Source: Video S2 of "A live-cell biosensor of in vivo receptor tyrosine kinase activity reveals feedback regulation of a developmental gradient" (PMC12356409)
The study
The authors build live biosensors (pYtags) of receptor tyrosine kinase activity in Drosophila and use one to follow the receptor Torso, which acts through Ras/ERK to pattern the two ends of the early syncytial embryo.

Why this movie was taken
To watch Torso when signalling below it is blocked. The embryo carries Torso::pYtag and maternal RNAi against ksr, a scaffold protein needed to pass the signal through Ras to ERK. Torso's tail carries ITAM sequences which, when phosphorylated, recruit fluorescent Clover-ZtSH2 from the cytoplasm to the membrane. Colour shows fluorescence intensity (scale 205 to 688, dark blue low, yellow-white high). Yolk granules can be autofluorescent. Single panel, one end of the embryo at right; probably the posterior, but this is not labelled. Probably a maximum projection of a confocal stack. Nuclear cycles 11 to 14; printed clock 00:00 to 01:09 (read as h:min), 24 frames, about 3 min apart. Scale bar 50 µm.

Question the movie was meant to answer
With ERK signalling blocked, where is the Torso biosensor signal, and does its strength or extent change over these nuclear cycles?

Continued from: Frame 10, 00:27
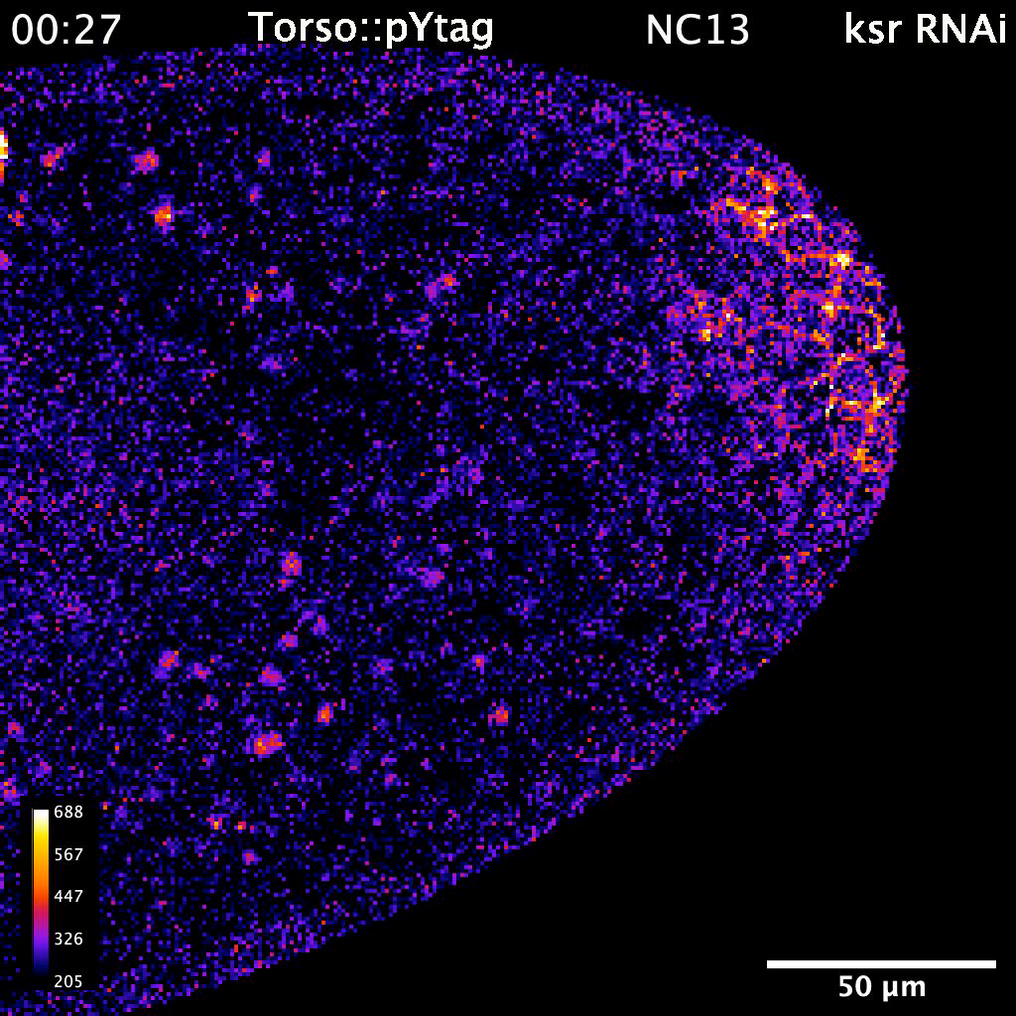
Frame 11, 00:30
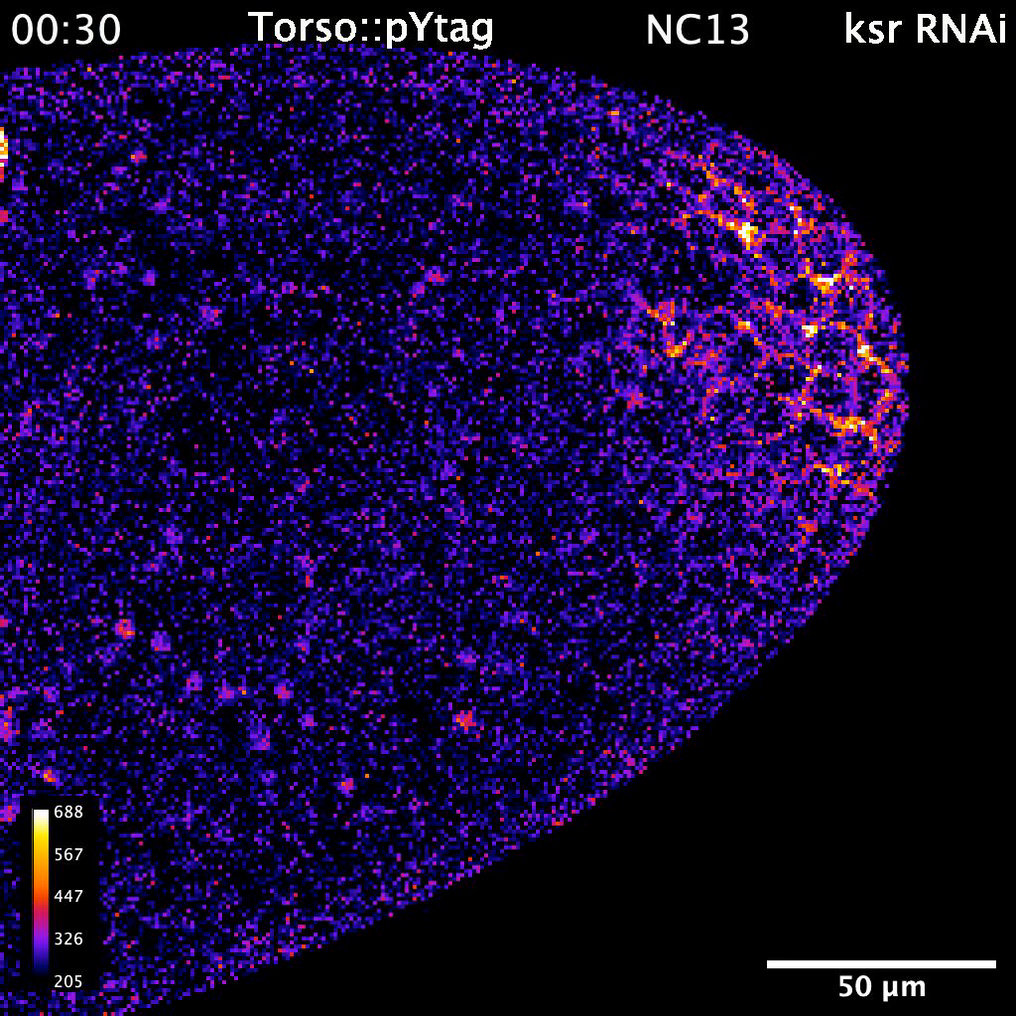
The polar cortex is sliding away from the tip and carrying membrane with active Torso along, so the domain's inner edge moves inward without new receptor activation being needed. Recognisable Clover-ZtSH2 spots on the shoulder and near the tip moved together by about 5–7 µm, inward and toward the dimmer flank. The inner patch moved slightly farther, to about 50 µm from the pole, which supports its travelling with the cortex. A bright trunk granule moved about 8 µm inward, but another only about 3 µm, so the flow is uneven. From other work, nuclei that swing poleward after anaphase partly move back within about 9 minutes [PMC8641897]; this is probably that return, undoing part of the poleward and sideways shift seen at 00:27.

Active Torso has also gathered into thicker strands with dimmer membrane between them. These now outline rounded compartments about 11 µm apart, close to the spacing expected of NC13 nuclei at the pole, so they are most likely furrows. A larger loop near the tip is probably two compartments whose shared edge is faint.

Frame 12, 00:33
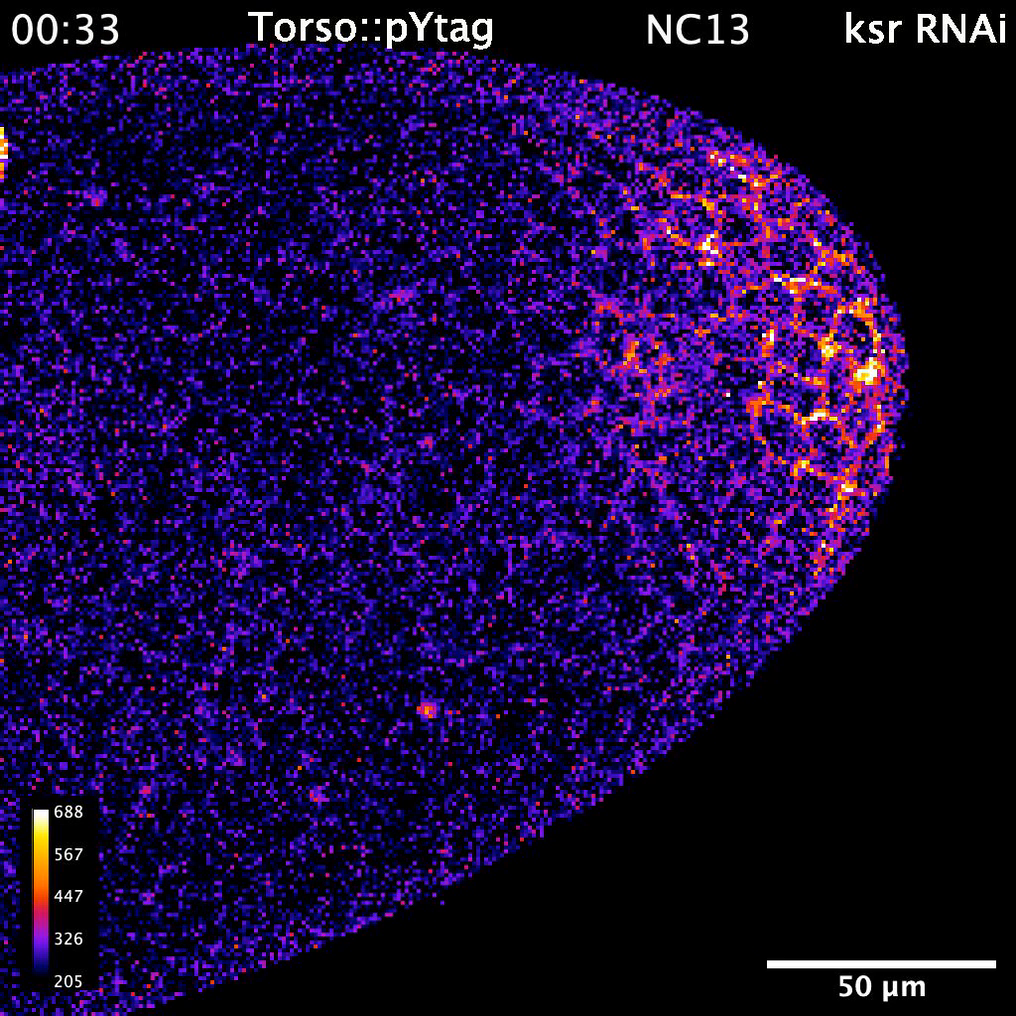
The polar cortex is still sliding away from the tip, now more uniformly with the cytoplasm beneath it. A bright Clover-ZtSH2 spot on the shoulder, the inner patch and three trunk granules all moved inward by about 7–10 µm. The patch, now about 57–59 µm from the pole, has loosened into a haze about 20 µm wide, spread over several furrow compartments.

Transport alone would have emptied the tip, yet strands there are as strong or stronger. The membrane between them is fuller, and the opposite flank has recovered signal. The active pool in view has therefore grown as well as moved, so my 00:30 account of moving membrane is incomplete. Newly phosphorylated Torso could explain the gain, but so could deepening furrows adding membrane with active receptors to the view, membrane drawn in around the tip, or better focus. The trunk stays dim, so general brightening is unlikely.

The strands have closed into a nearly continuous mesh of compartments about 11–12 µm apart. Its regularity makes furrows around single nuclei more likely than irregular folds.

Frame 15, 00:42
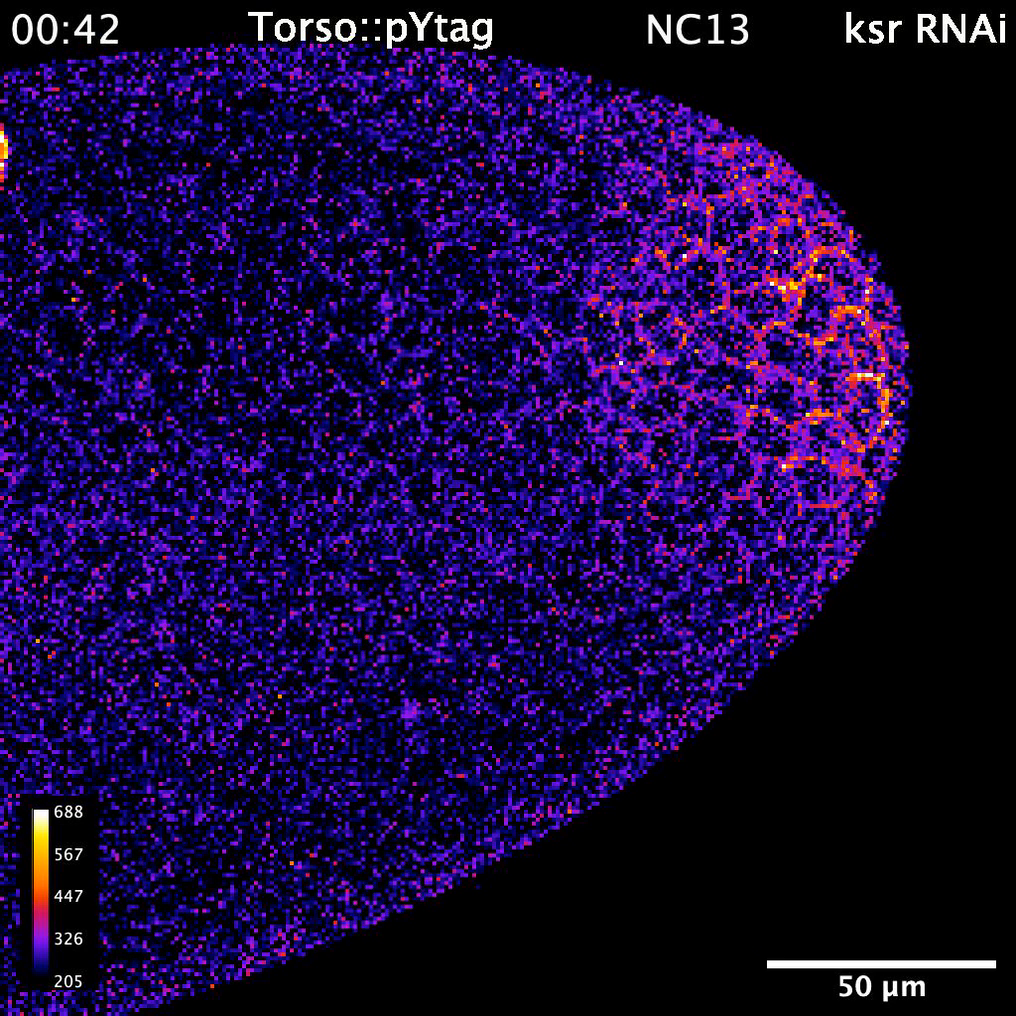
Torso's active domain has stopped sliding inward, and its receptors lie in a settled furrow mesh whose signal weakened late in the interval. The shoulder spot moved up to 5 µm inward by 00:36 and then held still, a trunk granule moved only about 4 µm overall, and the inner patch barely moved, so the return flow after mitosis has run down.

Strong Clover-ZtSH2 strands lasted until 00:39. By 00:42 the brightest spots had faded, signal had dropped on the opposite flank, and the inner patch had thinned into faint lines joining the cap. The mesh itself did not dissolve: its compartments keep a spacing of about 11 µm and the same positions, and a fainter version continues inward beyond the cap. That one-nucleus scale and stability point to NC13 furrows.

The gain at 00:33 was therefore not sustained. Because the furrows persist, their retraction does not readily explain the loss; fewer phosphorylated receptors, removal of receptor from the membrane or poorer focus are the main alternatives. The inner edge has not advanced.

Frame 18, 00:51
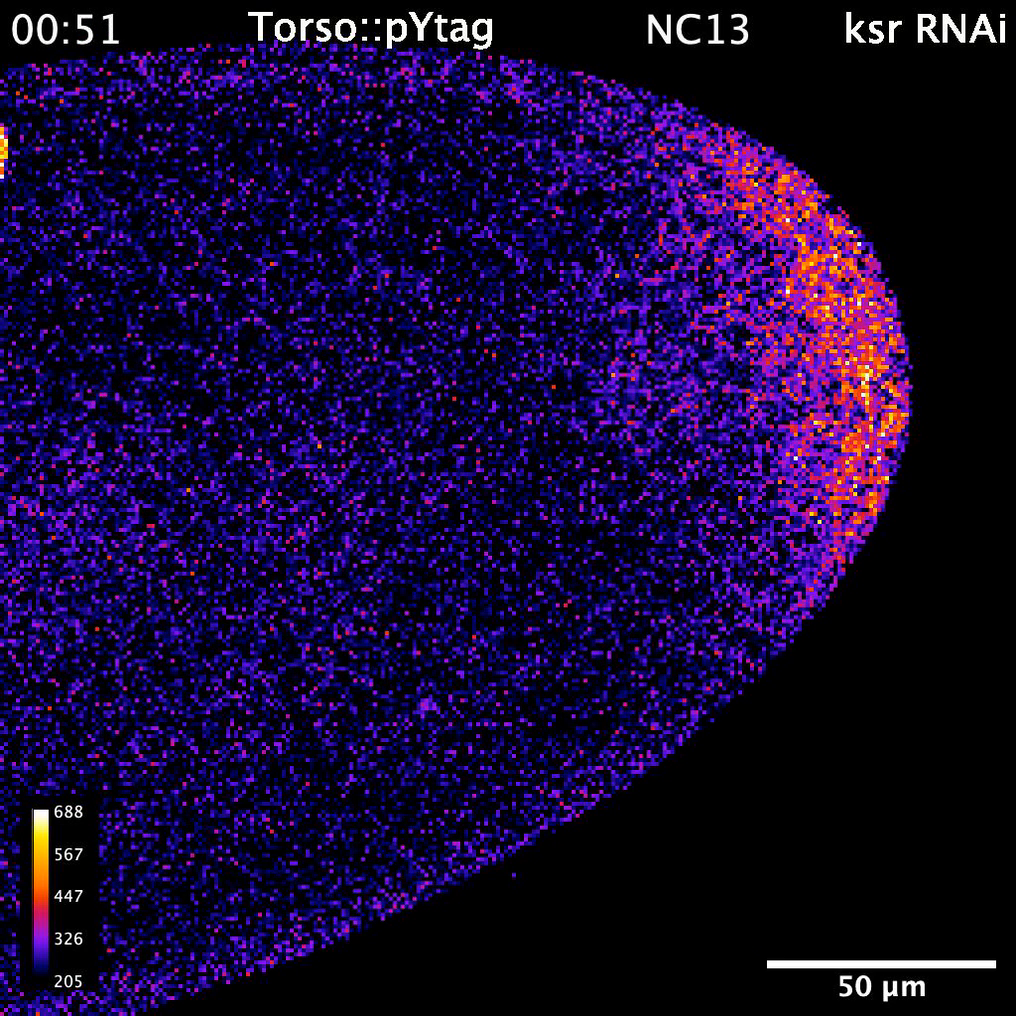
Torso's active pool first lost its line-like arrangement, then strengthened abruptly as a continuous cap closer to the pole. The furrow mesh was dimmer but still regular at 00:45 and became grainy by 00:48, before signal rose across the tip and both shoulders by 00:51, when no mesh remained in the cap. The strong band occupies roughly the last 25–30 µm, while the haze farther in has weakened, so the domain has become more sharply terminal.

Furrows retract at anaphase [PMC5786337], which can explain both the lost lines and some of the gain, as their membrane returns to the surface. More phosphorylated Torso, poleward gathering of receptor-bearing membrane or better focus are also possible. A trunk granule moved about 3–5 µm poleward, but by 00:48, and the faint inner patch had not moved by 00:51, so transport alone fits the timing poorly. The dim trunk argues against general brightening. The weakening at 00:42 was therefore not a lasting decline. Mitosis is probably under way, though nuclei are unmarked.

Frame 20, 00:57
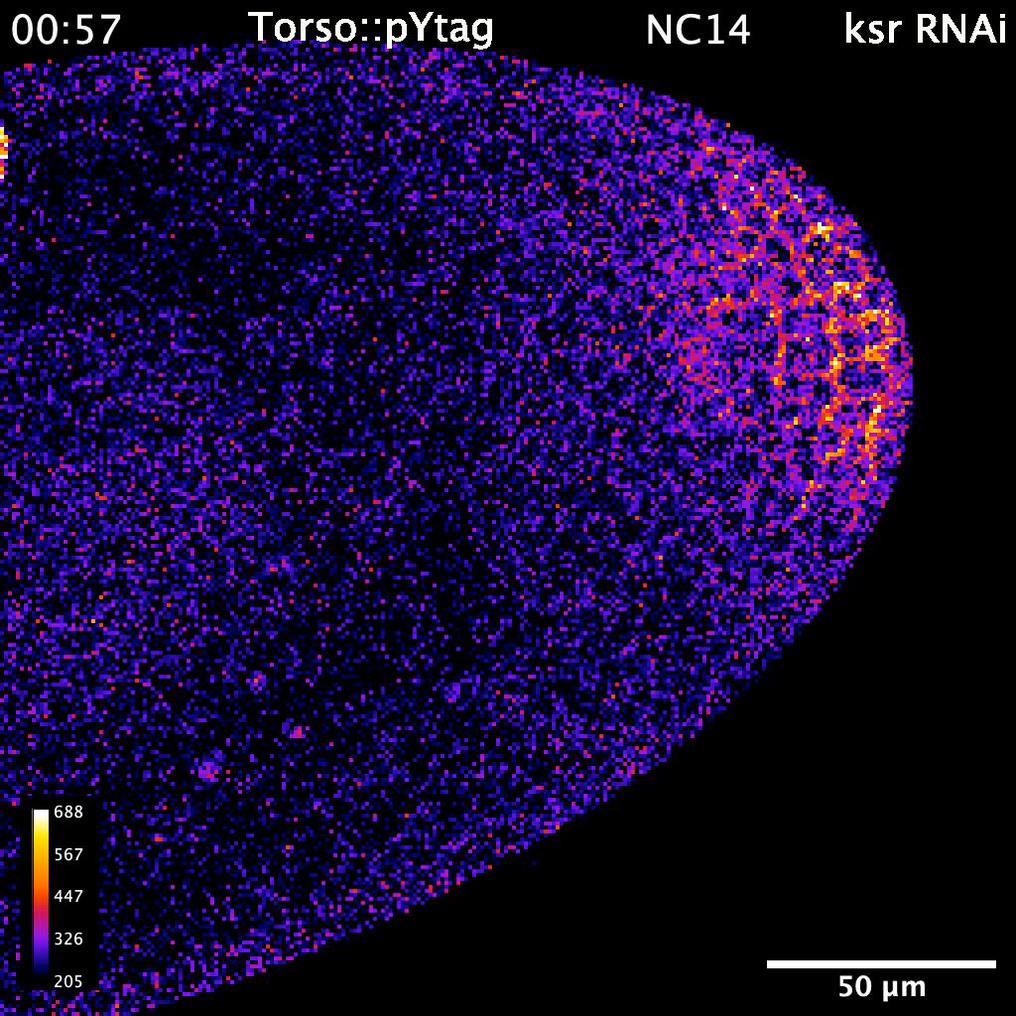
The embryo has entered NC14, completing its last syncytial mitosis, and membrane carrying active Torso is again resolving into lines after a poleward surge. By 00:54 the inner patch and a trunk granule had both moved about 9 µm toward the pole. By 00:57 the patch had moved about 4 µm more, while the granule slipped back slightly, so the flow was probably ending. From other work, nuclei swing poleward after anaphase begins and then partly return [PMC8641897]; this is the poleward half, matching the shift around the previous mitosis, whose inward return was seen at 00:30–00:33. Most of this movement followed the gain at 00:51, so transport cannot account for all of that gain.

Clover-ZtSH2 reached its strongest at 00:54 as bright spots and short lines around dark gaps, then settled into a network while the tip and opposite shoulder faded. Rearrangement can explain much of this without new phosphorylation. The compartments are about 7 µm apart, some two-thirds of the NC13 spacing, as expected if nuclei have doubled. These are therefore probably the first NC14 furrows, although the dark gaps could partly be nuclei excluding the reporter. Torso's active domain remains terminal, with a weak haze extending inward.

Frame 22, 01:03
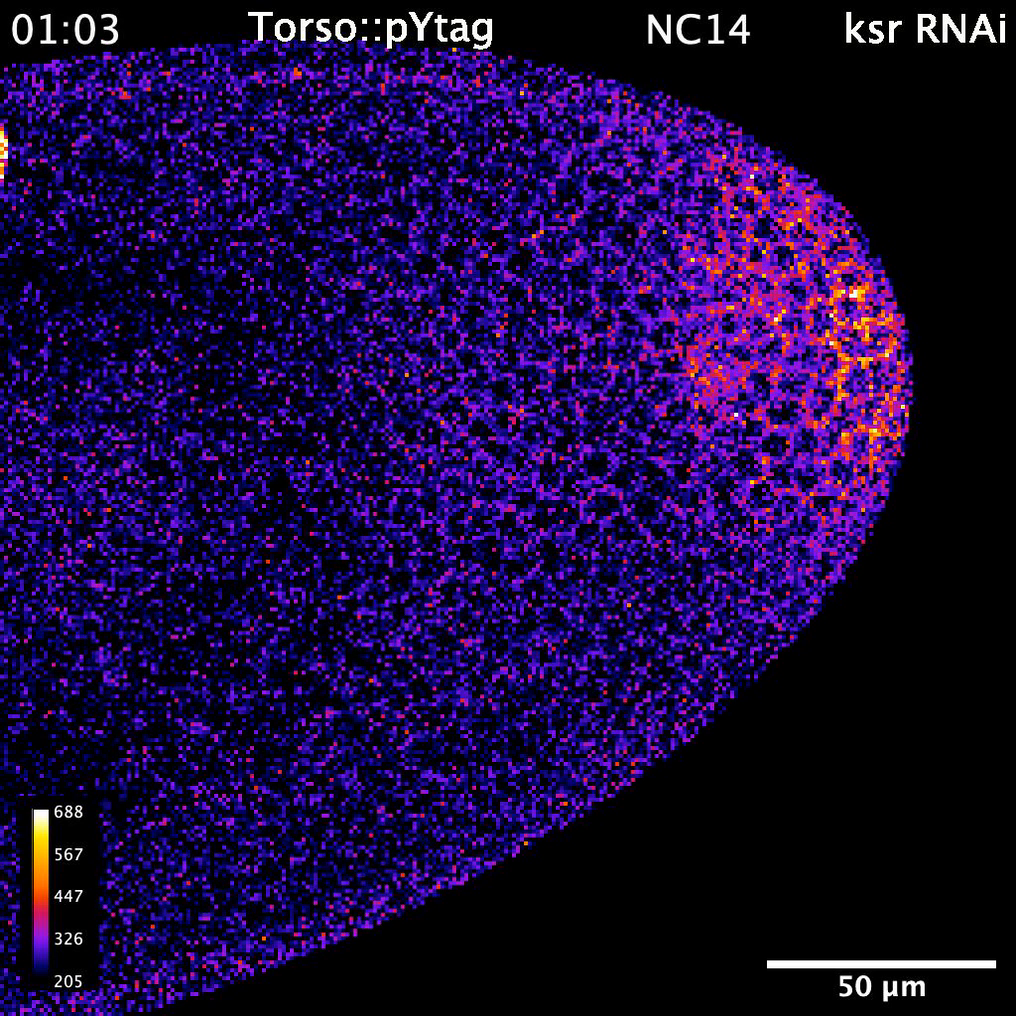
Torso stays active in a terminal mesh that is holding its position and becoming more even, while the NC14 cortex settles after the last mitosis. By 01:00 many bright Clover-ZtSH2 strands on the shoulder had broken up, and by 01:03 the brightest points were weaker, but the mean signal over the cap changed little and fell slightly at the tip. The active pool is therefore being evened out rather than growing. The compartments keep a spacing of about 7 µm, so the furrow pattern of NC14 is in place. The patch stays about 43–46 µm from the pole, so the poleward flow has stopped.

Beyond the cap, a faint mesh with dark gaps of about 5 µm and the same 7 µm repeat became clear from 01:00, first next to the cap. That matches NC14 nuclear spacing, so it is probably reporter in cytoplasm or young furrows around nuclei, not clear evidence that Torso activity has spread. The remaining trunk granules faded, probably because yolk now lies below the imaged cortex.

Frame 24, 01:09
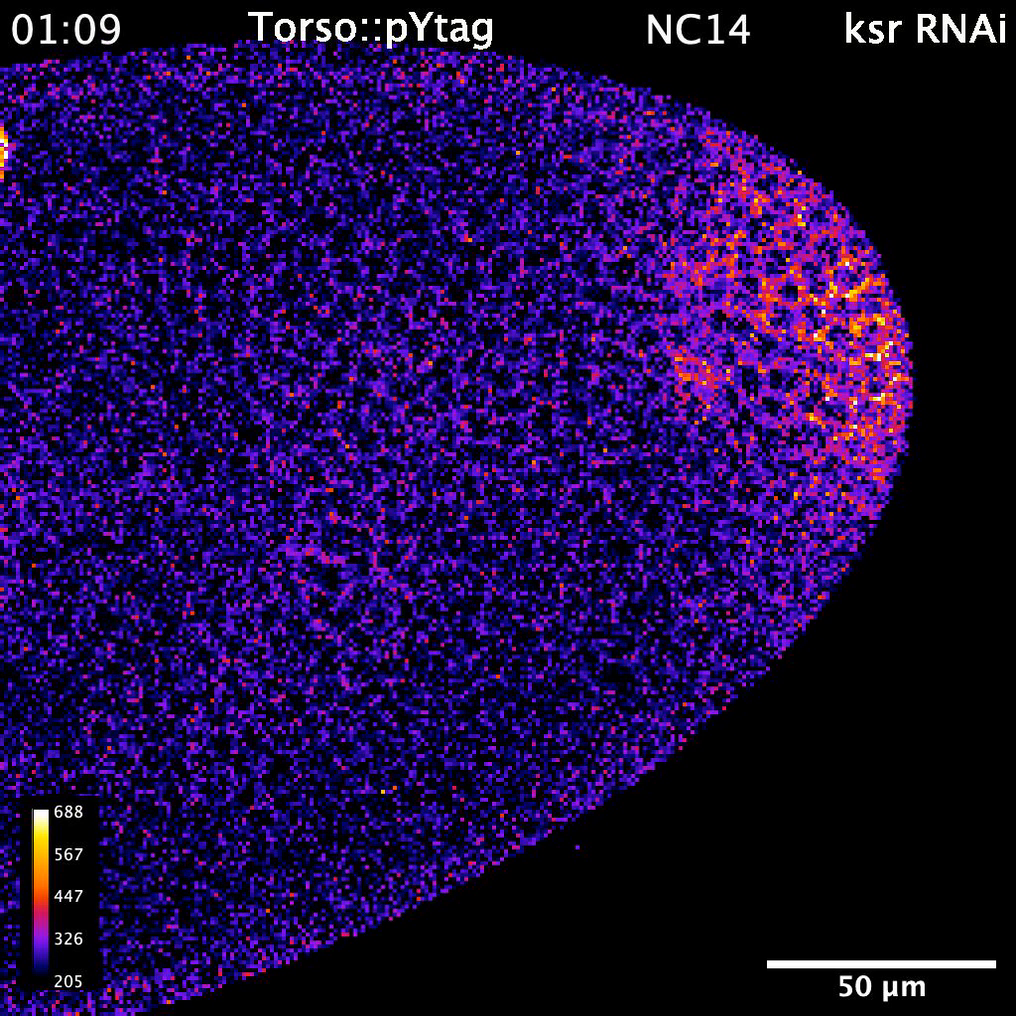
Torso remains active at the pole into early NC14, in a steady terminal mesh. Clover-ZtSH2 at the tip rose slightly by 01:06 and stayed there at 01:09, and many strands enclose dark gaps of about 5 µm spaced about 7 µm apart, as expected of young furrows around NC14 nuclei. The inner patch tightened and moved about 4 µm inward together with the cortex, probably the return after the poleward surge, so the small shift of the domain's edge need not mean new activation.

Faint signal also rose across the trunk, where the same mesh is now visible, without forming a second active domain. Cytoplasmic reporter in the clearing cortex is a likely source, and this general rise could account for the cap's small gain: relative to the trunk, the domain as a whole weakened.

Across NC11–14, Torso activity under ksr RNAi stays terminal. Its outer reaches fade, but the last 20 µm ends at least as strong as it began. In the study's wild-type embryo the signal over the same cycles falls by more than two-thirds. ERK output is therefore not needed to keep Torso active here, if the knockdown works, and may normally help to turn the receptor's activity down; one embryo of each kind cannot establish that.

